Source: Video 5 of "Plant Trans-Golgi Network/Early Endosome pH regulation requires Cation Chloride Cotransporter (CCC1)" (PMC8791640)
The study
The authors ask what CCC1, an ion transporter that carries chloride together with cations, does in plant cells. They compare wildtype Arabidopsis thaliana with ccc1 knockout plants, looking among other things at root cell growth and at responses to salt and osmotic treatments.

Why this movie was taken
It is one of four matching time-lapses of root hairs (wildtype and ccc1, each in control medium and in medium with 150 mM mannitol, which raises external osmolarity). This one is wildtype in 150 mM mannitol. Seedlings were germinated in medium in one-well microscopy slides and grown vertically. It is a single panel of transmitted-light microscopy of a living root in the region where root hairs form; there is no fluorescent marker. The printed clock runs from 0 to 398 minutes; playback is 48 min per second at 24 frames per second, so about 2 min per frame. Scale bar 100 µm.

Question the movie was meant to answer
How do root hairs of a wildtype root grow over time in medium with 150 mM mannitol, including their speed, duration and final length?

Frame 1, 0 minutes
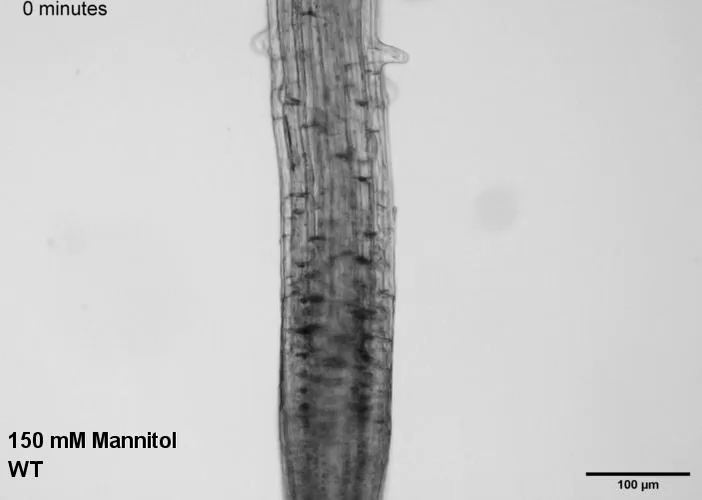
This is the growing end of a wildtype Arabidopsis root, where cells pass from division to elongation to differentiation. Near the tip, the tissue is dark and finely partitioned, as expected of short cells packed with cytoplasm. Toward the shoot, the cells become long and clear, because expanding vacuoles fill them as they elongate. Where elongation ends, hair-forming epidermal cells (trichoblasts) each bulge locally and then extend a tube by tip growth. In root hairs generally, turgor stretches a soft apical wall while vesicles deliver new wall and membrane, guided by Rho-type GTPases, reactive oxygen species, calcium and actin.

Turgor depends on cells holding more solute than their surroundings. Mannitol at 150 mM lowers the external water potential, so trichoblasts must accumulate ions or other osmolytes to keep expanding. The movie tests how fast, how long and how far wildtype hairs grow in this condition, as a reference for plants lacking CCC1.

Hair formation has just begun here: one trichoblast carries a short tube of roughly 25 µm, while fainter rounded bulges mark neighbours at an earlier stage. The epidermis tipward is still smooth. No cells look plasmolysed at this resolution, and the seedling has probably acclimated, since it germinated in its medium.

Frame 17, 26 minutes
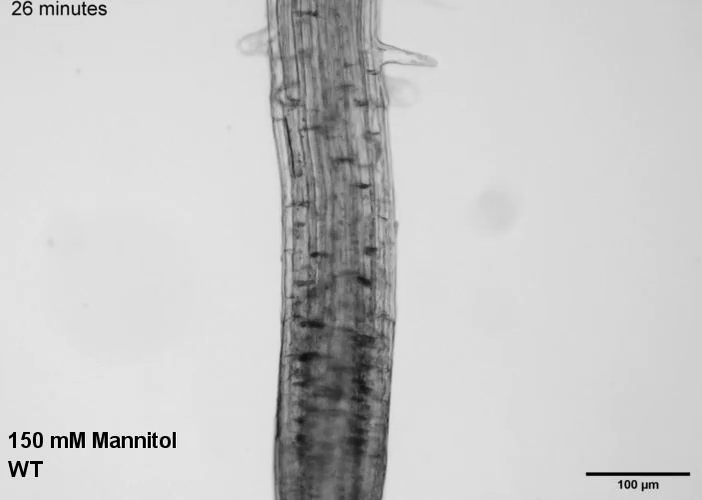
The trichoblasts are now in sustained tip growth. The most advanced hair has roughly doubled, from about 25 to 54 µm, so it extends at a fairly steady 1 µm/min or so. Its base stays broad while the shaft beyond it is narrower, as expected when wall expansion shifts from the initial bulge to a confined apical dome. Two fainter neighbours, probably out of focus, have also lengthened, by roughly 10–20 µm.

Meanwhile the root itself elongates. Cross walls beside the hairs hold their position, but walls nearer the tip are displaced tipward by increasing amounts, up to about 25 µm. A stretch of the elongation zone lengthens by about 14%, so those cells are expanding while the hair-bearing cells have stopped elongating axially.

Both kinds of growth imply that cells maintain enough turgor and solute uptake in 150 mM mannitol, though turgor is not measured here. Whether the hair rate is reduced needs the control movie.

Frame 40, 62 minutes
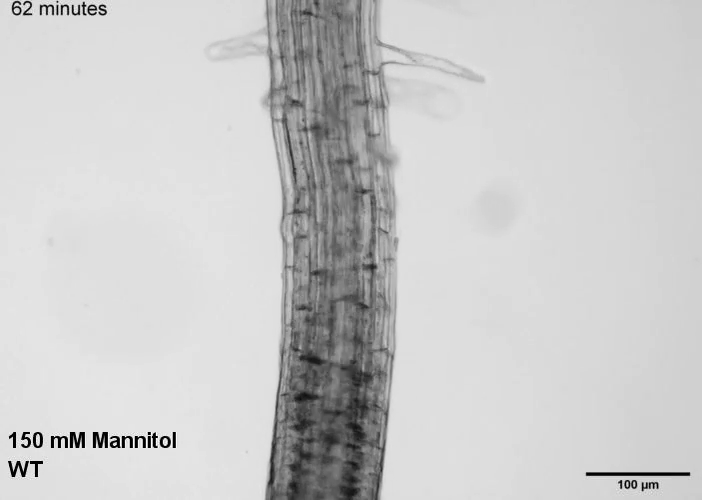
The established trichoblasts keep growing from their tips while younger ones closer to the root tip start their own hairs. The leading hair has extended almost evenly from about 55 to 103 µm, or 1.3 µm/min, with no slowing. Its two fainter neighbours have gained roughly 30 and 40 µm, so sustained growth is shared by all three.

Tipward of them, a rounded bulge now breaks through the epidermal outline, a blurred bump appears on the opposite flank from about 50 minutes, and another cell is swelling outward, probably an early hair. Initiation thus advances toward the tip as successive cells mature.

Walls around the newest swelling move only about 8–12 µm and are slowing, whereas those entering from the dark zone shift about 35 µm without slowing; the stretch between lengthens by about 23%. The swelling therefore begins before its cell has fully stopped elongating. Cells tipward also become clearer, consistent with vacuolar expansion. Probably Rho GTPase domains redirect wall loosening from the whole cell to one patch as elongation ends, while continued solute uptake offsets the water drawn in.

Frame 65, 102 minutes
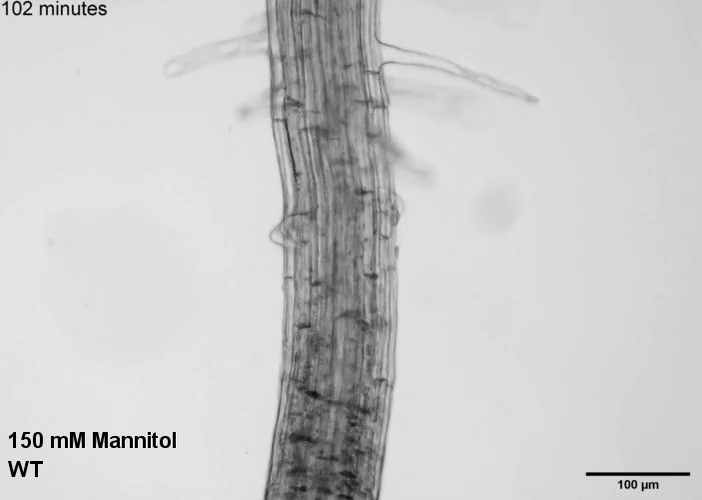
The root is now running several stages of hair development in parallel, and the oldest hair has not reached its final length. It lengthens from about 103 to 159 µm, or 1.4 µm/min. Its two fainter neighbours gain roughly 35–45 µm, though some growth may be hidden because they are out of focus.

The early bulges on both flanks, also out of focus, have become tubes and gained roughly 30–35 µm each, so those trichoblasts have moved from initiation into tip growth. Further tipward, the rounded swelling has pushed out by another 10 µm or so into a blunt dome, confirming that it was an early hair. A new bulge emerges on the opposite flank from about 84 minutes.

Elongation is shutting down tipward too: a cross wall just tipward of these bulges drifts about 8 µm, then nearly stops by 90 minutes, while the next stretch lengthens by about 28%. Secretion and wall loosening are probably being refocused onto the hair apex, with continuing osmolyte uptake sustaining turgor in mannitol.

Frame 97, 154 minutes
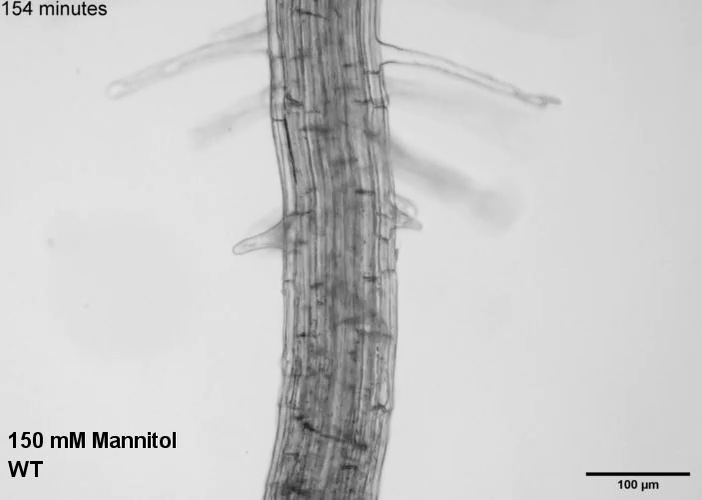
The hairs no longer grow in step: the leading hair pauses, while others keep extending in the same medium. It stops abruptly near 168 µm, stays put from about 110 to 136 minutes with a blunted apex, then sends out a new tip from one side of that apex. It adds about 20 µm overall to reach roughly 180 µm. Its apical growth machinery probably lost focus and reassembled off-centre, although growth through the focal plane could partly mimic this. The hair on the opposite flank gains nearly 60 µm at a steady 1.1 µm/min, so a general loss of turgor is an unlikely cause. A clear lens-shaped body, probably its nucleus, trails 60–70 µm behind that growing tip; in root hairs generally the nucleus tracks the tip at a near-constant distance [PMC13596882].

The younger dome becomes a tapering tube, gaining about 40 µm and accelerating from roughly 0.5 to 1 µm/min, probably as secretion focuses on its apex. Opposite it, a pointed hair emerges beside a rounded bulge.

Axial elongation also continues to shut down in sequence. A cross wall tipward of the young hairs drifts about 8 µm and slows, while the next stretch lengthens by about 30% and clears, consistent with vacuolar expansion.

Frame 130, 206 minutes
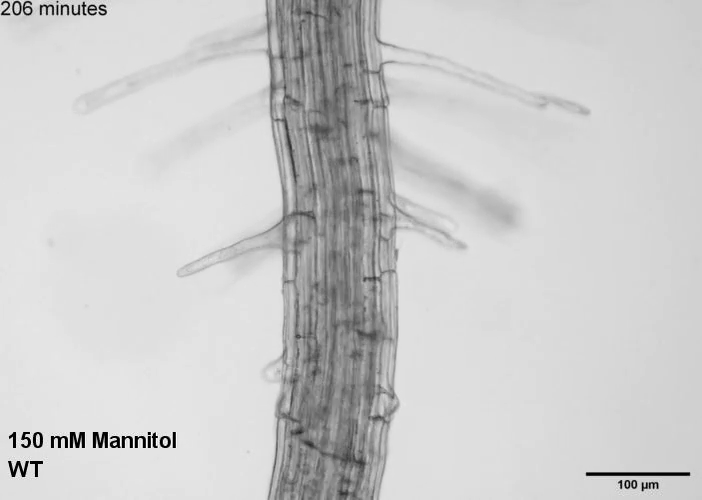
Hair growth now separates by age: the oldest hairs are slowing while younger ones extend rapidly. The leading trichoblast keeps growing through its new, side-formed tip, adding about 30 µm to reach roughly 210 µm, so its earlier pause was not final arrest. Its rate falls from about 0.8 to 0.4 µm/min, and its oldest counterpart on the opposite flank slows after about 165–180 minutes. Meanwhile, the younger tapering hair gains about 55 µm and the opposite pair 40–50 µm, near 1 µm/min. This age dependence suggests that secretion and wall loosening are winding down within old hairs, rather than osmolyte supply failing across the root. Age is not the only influence, because the more advanced hair of that young pair stalls for about ten minutes near 184 minutes, then resumes at 1.2 µm/min with a slight kink.

A new set of trichoblasts starts bulging on both flanks from about 165–180 minutes. Two bulges sit just shootward of their cells' tipward cross walls, the usual initiation site in Arabidopsis. One such wall drifts roughly 10 µm, mostly before 180 minutes, then nearly stops as its bulge swells, supporting a handover from axial elongation to local outgrowth.

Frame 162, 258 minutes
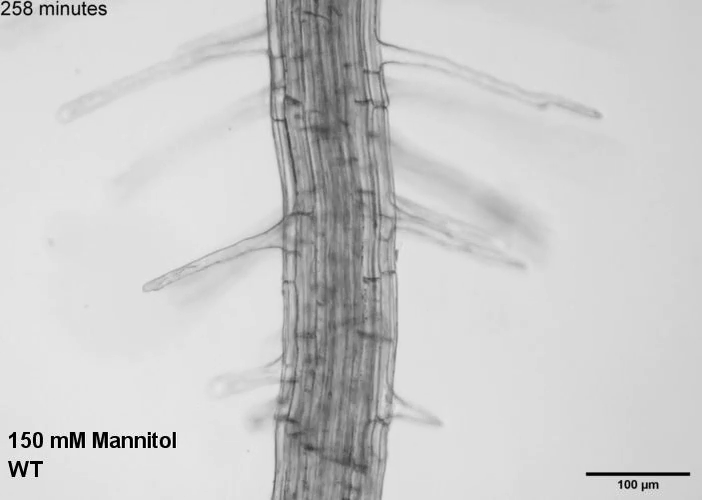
A younger hair now interrupts and restarts its tip growth, while the oldest hairs approach a stop and the newest trichoblasts enter tip growth. The leading hair adds only about 12 µm, reaching roughly 225 µm and creeping at 0.1–0.2 µm/min by the end; its older counterpart on the opposite flank gains about 18 µm.

The tapering hair grows at about 1.2 µm/min, then stalls abruptly from roughly 228 minutes, near 138 µm. Its apex rounds up and broadens over some 20 minutes; a new tip then pushes out from one side by about 250 minutes, leaves a shoulder and nears 0.9 µm/min at about 150 µm. It stays in focus, so this is real and resembles the leading hair's pause. Probably wall loosening spread over the dome before secretion refocused off-centre. In other work, a KCl pulse also swells root hair tips as apical actin disorganises, then reforms [PMC7504304].

Opposite it, a later-started hair adds about 60 µm at a steady 1.1 µm/min, and the newest bulges become tubes 30–55 µm longer. One accelerates from about 0.5 to 1.2 µm/min. Cross walls beside these hairs hold still, so axial elongation has ended there. Continued fast growth in young hairs argues against root-wide turgor loss.

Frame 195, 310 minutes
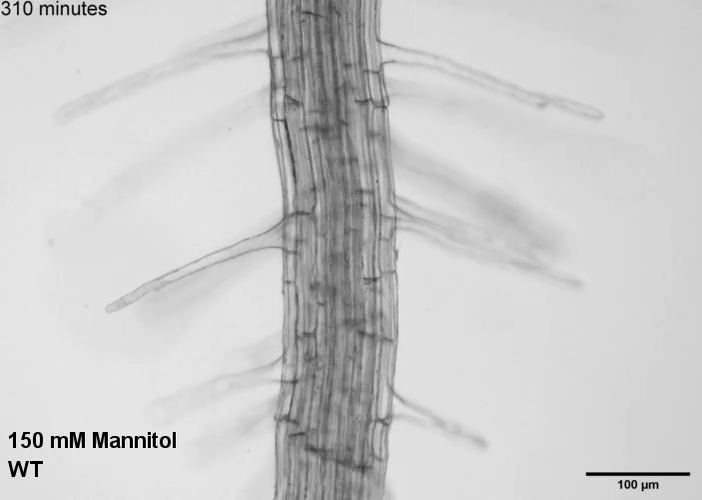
The oldest hairs have essentially finished growing, while the younger ones still extend in the same medium. The leading hair gains only about 2 µm and holds near 225 µm, and its older counterpart on the opposite flank gains just a few. Both keep their shape, so this looks like a switch-off of tip growth rather than collapse, probably as apical secretion ceases and the wall stiffens. In the opposite hair, the lens-shaped body, probably the nucleus, has stopped following the tip and begins to fall back from about 40 to 60 µm behind it.

The tapering hair extends at about 0.9 µm/min through its side-formed tip, then declines to about 0.6, reaching roughly 190 µm. The shoulder stays where growth halted, so the older wall is fixed and only the re-formed apex advances.

The hair opposite adds about 57 µm at about 1.1 µm/min. The newest tubes add about 45–60 µm; one hesitates near 272–280 minutes with a blunt tip, resumes at about 1.4, then slows again after 300. Brief stalls thus occur in young hairs too. Cross walls beside the newest tubes stay put, so solute and water uptake there now probably feeds hair growth rather than axial elongation.

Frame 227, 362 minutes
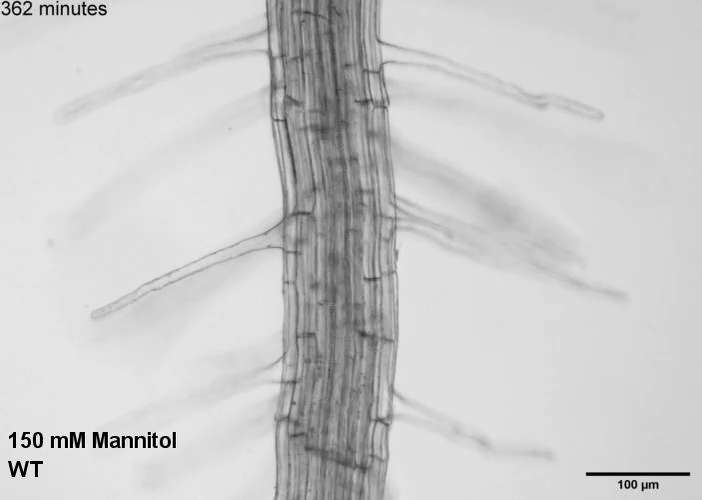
Hair growth is winding down in trichoblasts of intermediate age, while the newest hairs still extend at full speed. The oldest pair stay arrested, the leading hair holding near 225 µm. In its counterpart, the probable nucleus retreats from about 60 to 90 µm behind the tip, which suggests that the cell has left its tip-growth state rather than paused. The tapering hair adds only about 15 µm, slowing from roughly 0.4 to 0.2 µm/min at about 205 µm. The hair opposite adds about 45 µm, easing from about 1 to 0.7 µm/min, and at roughly 235 µm it has passed the leading hair. Hair length therefore already differs in the same medium; time lost in pauses may contribute.

The newest in-focus hair on that flank recovers from a brief slowdown, gains about 65 µm at mostly 1.2–1.4 µm/min and turns to grow more directly outward. Its bend stays close to where the tip slowed, which shows that only the apex extends while the older shaft is fixed. An off-centre return of the apical Rho GTPase and calcium domain could steer such a turn, although growth through the focal plane might exaggerate it.

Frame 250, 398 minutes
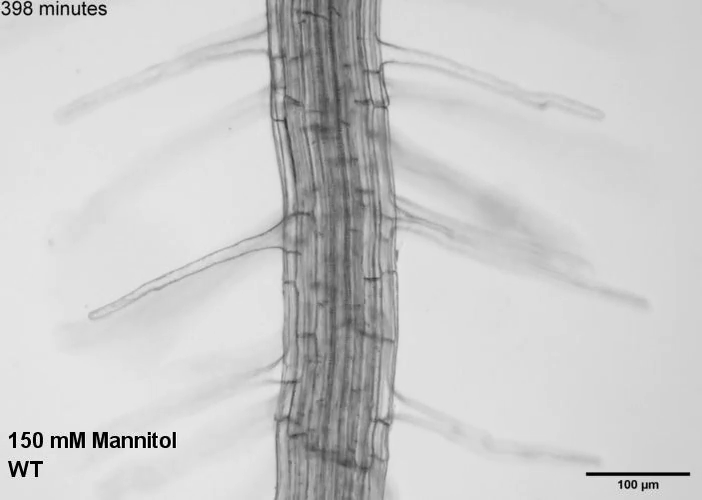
The tapering hair has now joined the oldest pair in arrest, while younger trichoblasts keep growing. It gains only about 2 µm, ending near 205 µm roughly five hours after its bulge appeared. In root hairs generally, the tip calcium gradient changes and reactive oxygen species at the apex decline when growth stops [PMC9359386]; neither is visible here. What can be seen is that the probable nucleus of the oldest opposite hair now lies about 105 µm behind its tip, farther than while it grew. The hair opposite the tapering one adds about 20 µm at a slowing 0.6 µm/min, reaching roughly 255 µm and clearly passing the leading hair.

The newest in-focus hair gains about 46 µm at a steady 1.3 µm/min, to roughly 215 µm. It now grows straight along its new direction, and its bend stays fixed behind the tip.

Wildtype hairs in 150 mM mannitol thus sustain about 1–1.4 µm/min, and those that finished did so near 205–225 µm after about 4–5 hours. The two still growing have not shown their final lengths. Their continued growth fits age-linked arrest better than general osmotic failure.

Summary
Wildtype trichoblasts end axial elongation, bulge near their tipward cross wall and then extend a hair from its apex. Turgor, maintained by solute uptake, probably drives both kinds of growth, with secretion supplying the hair tip; neither was measured. At 0 minutes the leading hair was about 25 µm long. New bulges followed tipward by about 50–62 minutes, near 84 minutes and again at 165–180 minutes, as cells there cleared and lengthened and their cross walls then came to rest. Swelling began while the walls were still slowing, consistent with a handover from whole-cell expansion to local outgrowth.

Hairs usually grew at 1–1.4 µm/min. The leading hair stopped abruptly at 110–136 minutes, restarted from one side of its blunted apex and ended near 225 µm by about 260–310 minutes. The tapering hair stalled from 228 minutes, broadened at its tip, restarted off-centre by about 250 and stopped near 205 µm by about 365–398 minutes. Two younger hairs stalled more briefly and still grew at 398 minutes. Old hairs slowed gradually and kept their shape as they stopped, so final arrest looks age-linked rather than a general osmotic failure.

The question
In 150 mM mannitol, wildtype hairs sustain about 1–1.4 µm/min, slow over the last hour or more, and stop near 205–225 µm. The tapering hair grew for about five hours including its pause; the leading hair, already started at 0 minutes, grew for at least four. The movie answers this partly. Speed is clear from 0–102 minutes for the leading hair and 310–398 for the newest. Matching tips at 310 and 398 minutes show final length for the oldest pair, and 362–398 for the tapering hair. Two younger hairs, at about 255 and 215 µm, are unfinished. In the companion movies, three wildtype control hairs grew at about 0.9–1.1 µm/min, two of them ending near 200–215 µm, and three ccc1 hairs in mannitol grew at about 0.7–0.8 µm/min, ending near 160–170 µm. This control root therefore gives no sign that mannitol slowed wildtype hairs. With one root per condition, few measurable hairs and projected lengths, neither a mannitol nor a CCC1 effect can be concluded.

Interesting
1. Two hairs paused for 20–30 minutes, blunted or broadened at the apex and resumed from one side of it; both shoulders persist to 398 minutes. The apical growth domain may disperse over the dome and reform off-centre. None of the six companion hairs measured paused that long, but the sample is small. I am confident of the pauses, less of the cause, which could include local resistance from the medium. Imaging a ROP2 reporter with a calcium sensor, in mannitol and control, would test this.

2. The newest in-focus hair turned outward after about 310 minutes, just after a brief slowdown, leaving a fixed bend. The turn may be a milder form of the same off-centre restart, or follow contact with something in the medium. The turn is clear, but its angle could be distorted by growth in depth. Three-dimensional imaging with a tip marker would help.

3. A lens-shaped body, probably the nucleus, trailed the oldest opposite hair's tip by about 60–70 µm during fast growth, came within about 40 µm as growth slowed, then retreated to about 105 µm after arrest. Trailing bodies also turned back after arrest in companion control and ccc1 hairs. Retreat may mark true arrest, whereas the leading hair's body kept closing on the tip during its pause. My confidence in the movement is fair, in the identity moderate. A nuclear marker would settle it.

